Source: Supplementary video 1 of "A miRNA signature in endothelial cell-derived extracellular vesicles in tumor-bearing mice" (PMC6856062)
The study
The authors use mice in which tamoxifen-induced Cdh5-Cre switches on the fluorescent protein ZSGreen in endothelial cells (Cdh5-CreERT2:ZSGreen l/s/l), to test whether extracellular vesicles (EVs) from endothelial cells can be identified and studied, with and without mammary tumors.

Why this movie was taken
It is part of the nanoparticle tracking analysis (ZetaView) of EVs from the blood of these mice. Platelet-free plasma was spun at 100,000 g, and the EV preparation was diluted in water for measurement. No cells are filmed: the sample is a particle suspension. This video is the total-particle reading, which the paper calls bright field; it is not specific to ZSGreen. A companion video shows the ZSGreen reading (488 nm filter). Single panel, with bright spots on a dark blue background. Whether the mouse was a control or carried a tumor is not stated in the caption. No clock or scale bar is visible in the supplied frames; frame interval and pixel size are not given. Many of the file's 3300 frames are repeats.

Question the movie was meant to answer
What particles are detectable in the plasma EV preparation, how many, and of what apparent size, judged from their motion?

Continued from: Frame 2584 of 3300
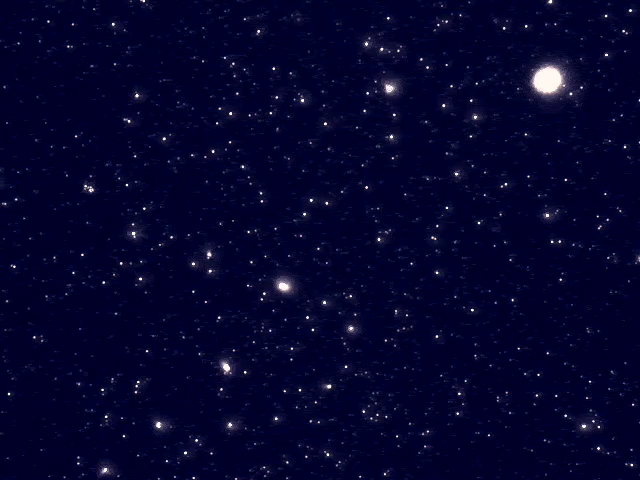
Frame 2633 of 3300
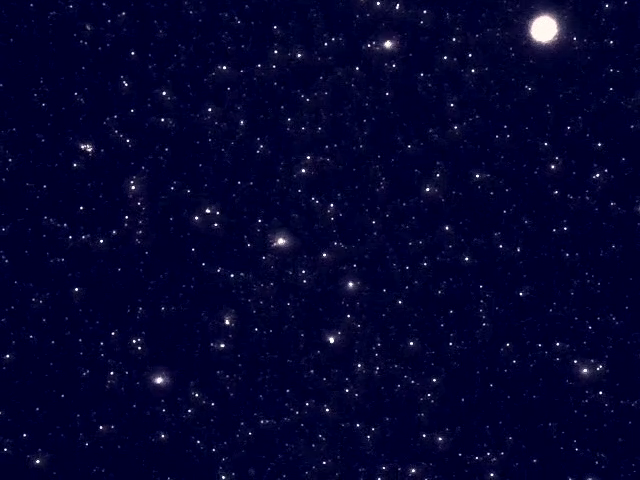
The suspension drifts on as one population, covering about 8–11% of the field height without another 6% leap. That agrees with a recording gap recurring every 60 frames or so, since the next would fall just after frame 2633. Distance rises across the field: about 8% for the grainy scatterer, 9–10% for most mid-field bodies and 10–12% on the disc's side, including scatterers far weaker than the disc. Mild fluid shear explains this better than weight-dependent settling. Since frame 2402 the disc itself has travelled over half the field height, within about 2% of the distance measured for the small particles on its side.

Scattering from individual bodies flickers independently. A small haloed particle near the trailing edge is bright at 2584, 2600 and 2625 but faint or almost lost at 2609, 2617 and 2633, so a single view would undercount such bodies. The two-lobed particle alternates between drawn-out and compact, and the grainy one ends as a crosswise cluster, both consistent with irregular aggregates tumbling. The disc widens and narrows twice, again arguing against swelling. The faint majority shows no net loss or clumping.

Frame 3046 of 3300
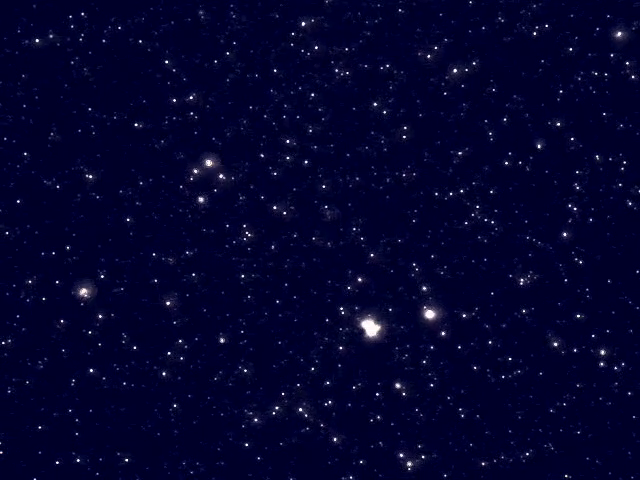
The plasma preparation is being sampled at successive places in the chamber, with steady drift at each. The disc leaves through the leading edge soon after 2641, and the particles are replaced at 2695–2701 and again at 2995–3001, while one arrangement can be followed between. A replacement every 300 frames makes eleven positions in 3300 frames, a common ZetaView setting [PMC11080698].

The pace falls at each recent move, from about 1.1% to 0.9% and then 0.6% of the field height per six frames, yet is level at each place. Earlier it rose to about 2.1% and then fell, so speed probably reports position in a slow chamber flow. Within a place it does not follow scattering intensity. A grainy body goes from faint to ring-like, clustered and arc-shaped, fitting an aggregate turning or refocusing rather than dispersing. An intense lobed body at 3046 is newly sampled, not newly clumped.

The faint majority recurs at each position but not evenly: about 740 spots are detected per view here against about 470 at the sparsest earlier place. Uneven lighting, focus or concentration could cause this, so one position would not give a fair count. None of this identifies endothelial vesicles.

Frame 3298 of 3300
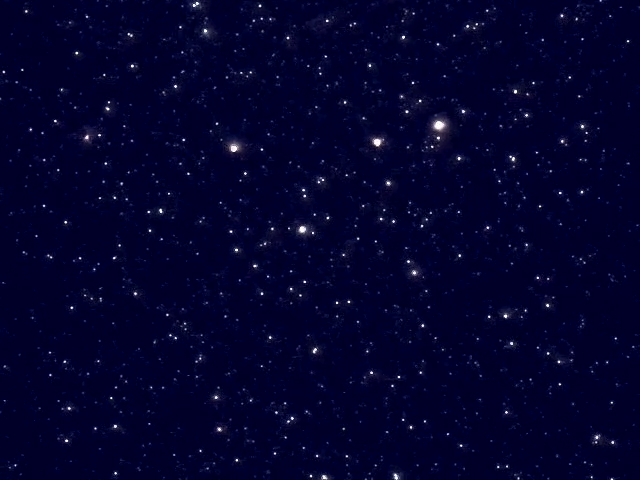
The plasma preparation ends its reading as one continuously followed, drifting population, supporting the idea of about 300 frames per sampled position. The intense lobed body and its compact neighbour each travel about 39% of the field height, whereas bodies on the far side cover only 32–35%, so gentle fluid shear again fits, though size effects are not fully excluded. Progress per 42 frames is shortest, about 4%, in the two intervals without an expected recording gap and roughly 6–9% elsewhere, which strengthens the recurring-gap explanation.

The lobed body changes from broad to forked by frame 3256, then to a small compact spot by 3298, without visible fragments leaving. An aggregate turning or leaving focus is likelier than disassembly. Another mid-field particle goes from weak to haloed by 3214 without entering from an edge, probably also by turning or refocusing. The faint majority persists: numerous vesicle-sized candidates, but their membrane identity and endothelial origin remain unproven by this reading.

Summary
Blood cells, platelets and endothelium shed membrane vesicles into plasma; high-speed pelleting concentrates them, with probable lipoproteins, which can copurify with plasma vesicles [PMC4834552], and protein aggregates. In water, each particle combines random Brownian steps, whose size reports hydrodynamic diameter, with shared drift. Hundreds of mostly faint candidates fill the view from frame 1 to 3298. The population is replaced every 300 frames (295–301 through 2995–3001), probably eleven sampling positions, a common ZetaView setting [PMC11080698].

Drift is nearly level within most positions but rises from about 0.4% to 2.1% of the field height per six frames by frames 901–1500, then falls to 0.6% by the end, so it mostly reflects place in a slow chamber flow; only the first 300 frames show clear acceleration. Weak and intense particles move together, with a mild sideways gradient, which argues against settling. Abrupt advances every 60 frames carry about five ordinary steps of both drift and diffusion, so recording time is missing there. Rare intense bodies change outline, and a saturating disc widens and narrows reversibly (2401–2633), which fits tumbling or refocusing better than swelling. No fusion, break-up or progressive clumping was evident.

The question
Partly answered. The preparation contains numerous dispersed particles: roughly 470–750 detected spots per view depending on position, mostly weak scatterers, with brighter ones and a few extreme bodies. The weak scatterers are plausible vesicles, but scatter cannot separate them from lipoproteins or protein aggregates, or show endothelial origin. The ZSGreen companion video yields about 57–84 spots per view at the same detection threshold, but its exposure and dilution may differ, so the two counts do not give an endothelial fraction.

Motion is suitable for sizing: after drift is removed, random spread grows in proportion to time, and bright tracked particles (excluding extreme bodies) spread about 0.6 times as much as faint ones, so they are probably about 1.6 times wider on average. Absolute diameters need the unknown time and pixel scales, and concentration needs dilution and sampled volume. For any one body, spot width is no substitute: the disc's width nearly doubles and halves between 2401 and 2633.

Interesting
1. Rare intense, irregular bodies recur (2066, 2451, 3046). They may be vesicle or protein aggregates, or residual platelet material. I am confident that they are present, not of their identity or origin. Compare plasma before and after pelleting, and size-exclusion preparations; stain for CD41 and image by electron microscopy.

2. Some bodies switch between faint and saturating (307–355), alternate between elongated and compact (2437–2446) or flicker independently (2584–2633). Doublets or non-spherical particles may be tumbling, so tracking could count several vesicles as one. Confidence is moderate, because focus changes can look similar. Test with faster scattering recordings, two-colour vesicle mixing and cryo-electron microscopy.

3. The number of detected spots changes mainly between positions, falling to about 470 (1201–1500) and rising to about 740 (2401–3300), with little change within one. The ZSGreen video also has higher counts at its later positions, so uneven lighting or focus is likelier than biology, though uneven concentration is possible. Confidence is moderate. Repeat with calibration beads and with the positions read in reverse order.

